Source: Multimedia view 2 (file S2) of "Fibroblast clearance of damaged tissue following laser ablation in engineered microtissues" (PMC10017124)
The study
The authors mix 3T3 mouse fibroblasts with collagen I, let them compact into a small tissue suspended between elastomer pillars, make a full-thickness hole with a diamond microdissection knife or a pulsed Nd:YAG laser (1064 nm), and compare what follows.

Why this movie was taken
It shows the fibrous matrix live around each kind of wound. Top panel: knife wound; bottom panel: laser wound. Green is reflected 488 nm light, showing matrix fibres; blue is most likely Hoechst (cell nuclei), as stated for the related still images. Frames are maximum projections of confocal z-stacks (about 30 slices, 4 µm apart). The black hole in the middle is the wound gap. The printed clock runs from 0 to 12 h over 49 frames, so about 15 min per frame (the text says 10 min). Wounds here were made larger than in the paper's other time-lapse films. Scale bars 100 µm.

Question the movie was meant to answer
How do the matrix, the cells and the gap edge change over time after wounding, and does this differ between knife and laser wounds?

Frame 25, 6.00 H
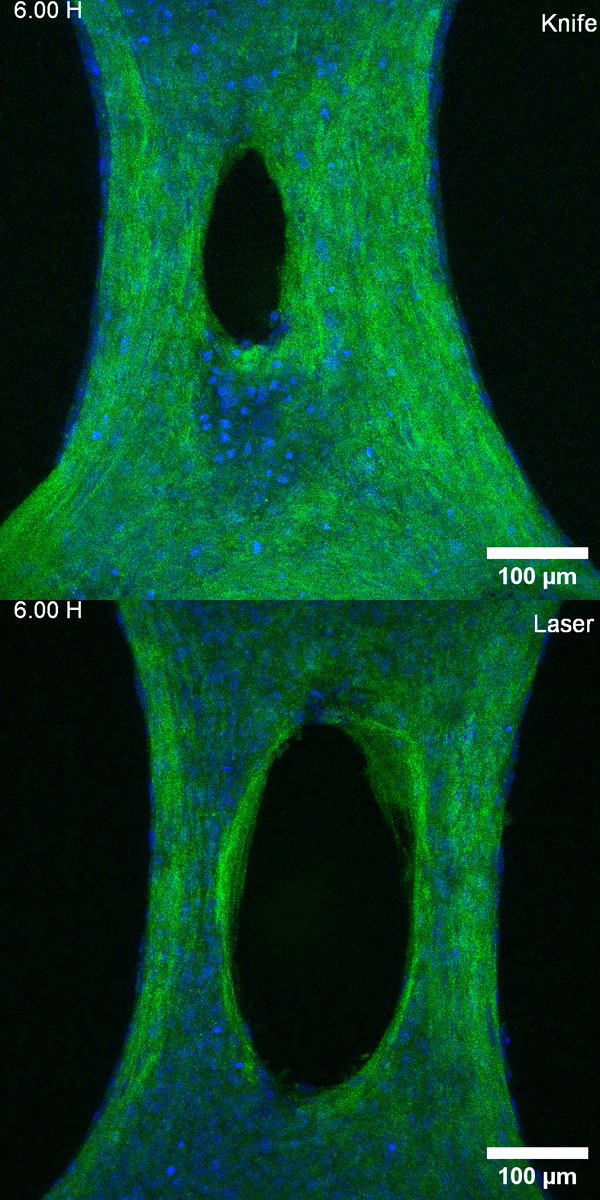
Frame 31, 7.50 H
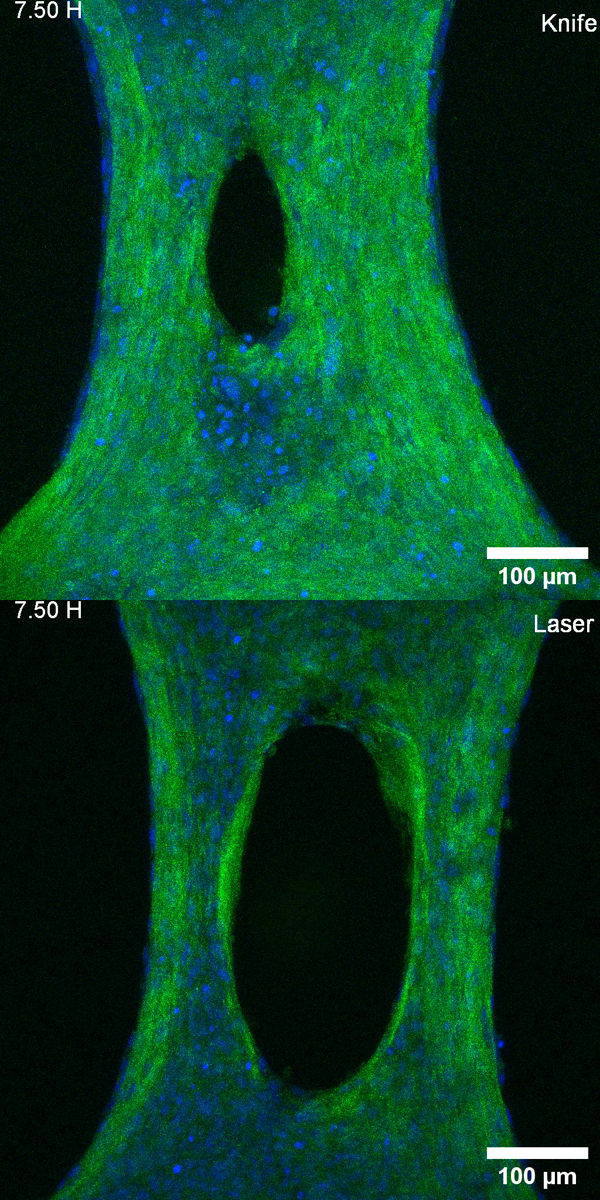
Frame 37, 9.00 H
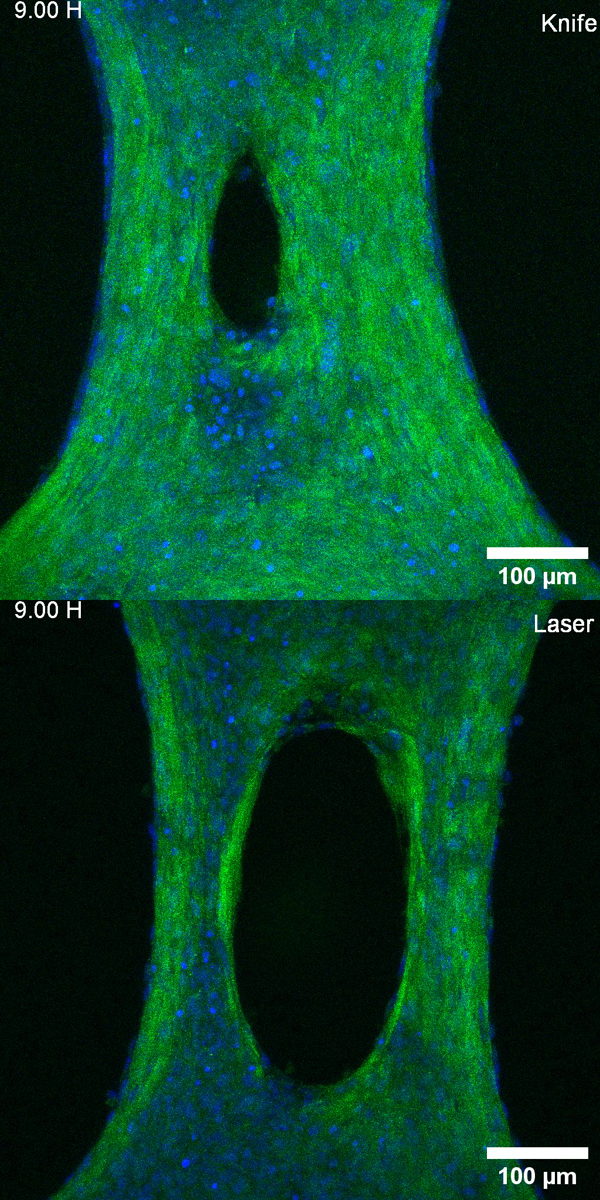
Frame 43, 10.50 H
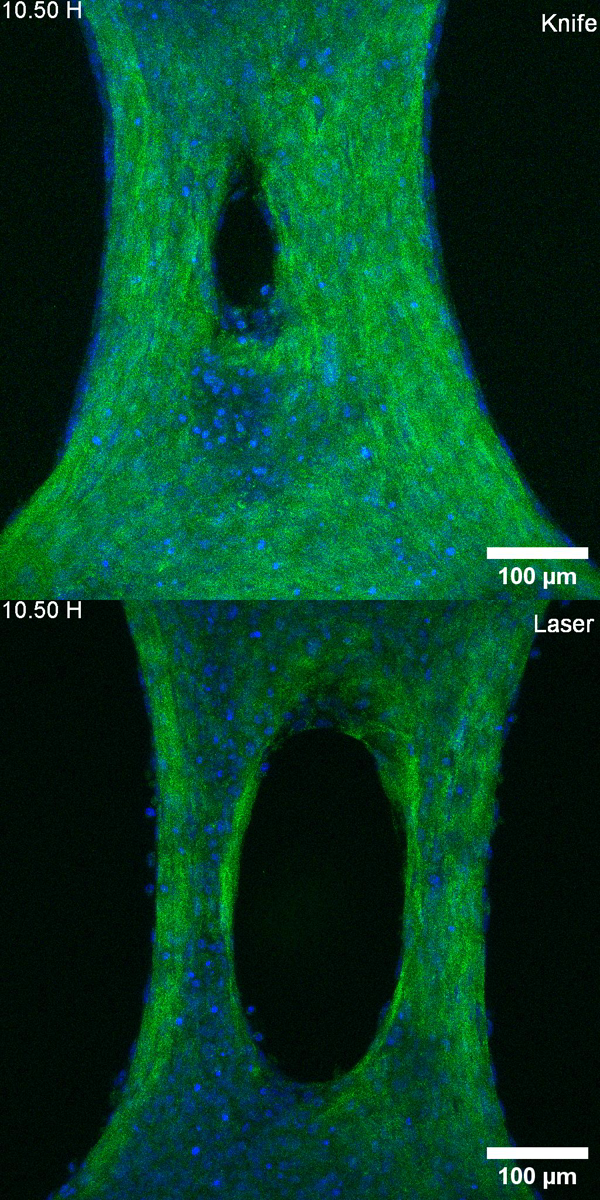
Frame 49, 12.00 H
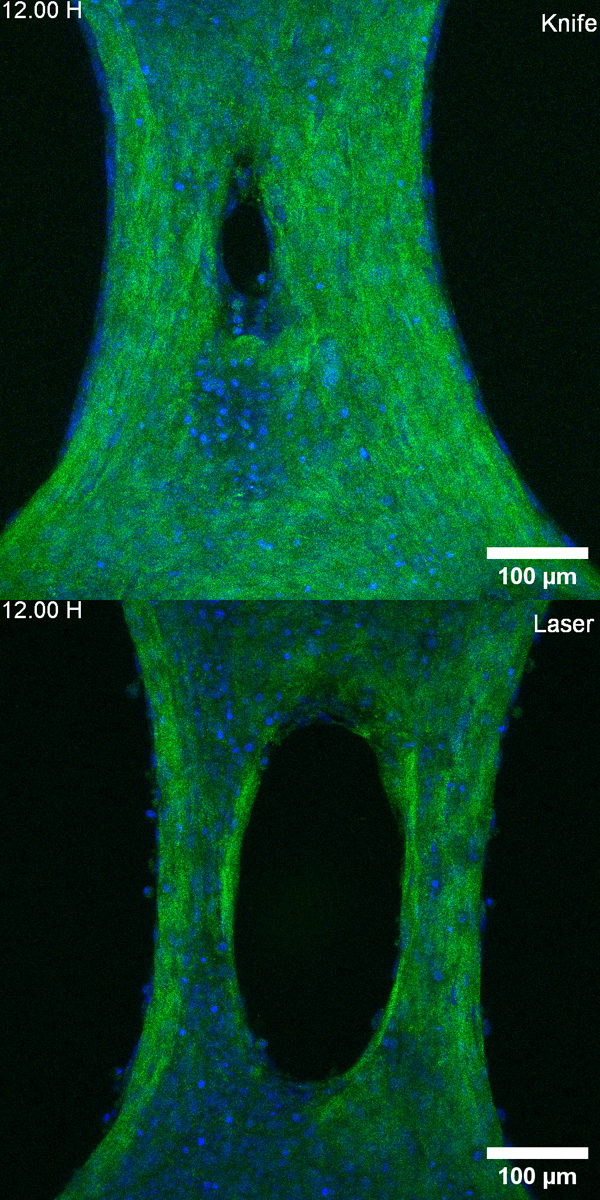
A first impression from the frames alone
Two-cell bridge closes the corner and leaves a fibre-poor pocket behind it. Seen: nuclei from both sides approach across the narrow tip from 7.75-8.75 h. The margin then moves on while a dark notch stays behind the nuclei, and it fills with nuclei and faint fibre signal only by 11-12 h. Inference: cells may span the shortest chord first and backfill later, so this end closes by arching while the other end closes by a broader strip. One wound may therefore use two local modes, set by curvature or by local cell supply.

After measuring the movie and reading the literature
Cells cross wound corner, leaving faint thin film
At one pointed tip of a knife wound in an engineered tissue, two fibroblast nuclei meet across the corner and the wound edge moves on with them; the dim patch left behind is not an empty hole but already holds faint material, into which more cells later move.

What cannot be tested comes first. These are maximum projections without membrane, actin or fibronectin label, so cell contact, depth and the nature of the faint signal are unknown, and the labelled event happens once.

At the upper tip of the knife wound, two nuclei on opposite walls come together, from 27 µm apart in frame 32 to 11-14 µm in frames 34-36, and the open margin rounds off just below them. The margin then advances about 42 µm by frame 43 while the fibre-rich level behind it moves only about 7 µm. The first reader saw this sequence correctly.

Two points change. The notch left behind is dim but not empty. If it were, stray light from the bright walls should give about 21 counts; it reads 25-33. Before bridging the same tip void reads 16-18, below its prediction. Some pixels, up to about a fifth in a few frames, remain compatible with empty, so a small or brief hole is possible. And the bridge does not last: by frame 37 one nucleus leaves down the right wall, the other leads the margin and later settles on the left wall. Later nuclei appear behind them while green rises gradually.

The likely reading is that fibroblasts cross the corner with a thin sheet that is then colonised. Most of this is known. The same group described edge fibroblasts moving tangentially both ways, towing fibronectin, and a late stage in which cells fill the gap without collagen. Why concave corners should be crossed first is covered by chord models. What remains new is a view of two nuclei meeting and parting at one corner.

The claim of two closure modes is not supported: the other end also grows a fibre-poor, nucleus-bearing strip, though with more nuclei arriving together with the signal. Shape and cell supply cannot be separated in one wound.

Recurrence is weak. In movie S1 a comparable arc with a pale patch is clear at one of six tips and doubtful at another. The laser wound in the main movie shows no steady growth of a fibre-poor rim.

The source paper shows the notch without comment: its '8 h' knife panel resembles frames 40-41, which the movie stamps 9.75-10 h. The printed hours are therefore uncertain by about a fifth; the order of events is not. Optical slices with actin and fibronectin labels at several corners would decide whether crossing is a distinct step.

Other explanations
(Not mutually exclusive.)
1) Arch over an empty hole, backfilled later: about 0.12. For: a dim notch; 17-20% of pocket pixels at frames 33-34 are near the empty prediction. Against: pocket means 25-33 versus 20-22 predicted empty.
2) Nuclei at different depths, meeting only in projection: about 0.2. The first reader's refuter cannot be tested. It does not remove the margin advance: the pixels were dark in every slice before and are not afterwards. But bridging as cell contact would fall.
3) Passive zipping by approach of the walls: about 0.1 as the sole cause. The walls do narrow, but the tip fibre front moves only 148 to 155 up to frame 43 while the margin moves about 42 µm. Later (frames 45-49) the fibre level also advances, 161 to 180, so thickening or wall approach contributes then.
4) Two modes at the two ends: about 0.1. Against: the other end also grows a fibre-poor, nucleus-bearing strip, margin 330 to 277 (frames 31-49), fibre level 333-340 until frame 43. For: many nuclei arrive there with the signal (blue 33, green 37 at frame 41) against few at the tip. One wound cannot separate supply from shape.
5) Focus, bleaching or display artefact: under 0.05; open-gap green stays 15-17.

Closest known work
PMC4799373 (opened; passages plus 12,000 characters of Results and Discussion), nearest. Same 3T3/collagen model and knife wound: tangential edge cells, towed fibronectin, a late collagen-free filling stage, a single layer that thickens, and fibroblasts that 'span the gap' once edges are close. This already accounts for a fibre-poor, cell-bearing zone. Left as new: the view of one corner, with two nuclei meeting and then parting. It says bridges and zippering as described in embryos were not seen.
PMC3764044 (opened): fibroblasts fill scaffold pores as tensioned chords, favouring high curvature. Differs: fixed samples, rigid pores.
PMC3350529 (opened by passages): a contracting cell on a concave surface is stretched between adhesions and sets a new, flatter interface. Differs: bone cells, weeks, rigid substrate.
PMC4510701 (abstract only): epithelial gap geometry sets the closure mode.

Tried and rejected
Empty pocket: disfavoured by wall-distance matching and the stray-light model, with the residual near-empty pixels stated. Lasting bridge: rejected, the pair splits by frame 37. Two modes by end: not supported. General behaviour of wound tips: not supported, 1 of 6 S1 tips. Laser wound, main movie: the green 35-to-60 zone at the upper end varies 23, 29, 32, 28, 29, 24, 30, 34 px at frames 21-49, so no clean growth; my first version quoted only the two end values, and I no longer count it as a repeat. Fixed threshold of 30 for the margin: unreliable because the dim film straddles it.

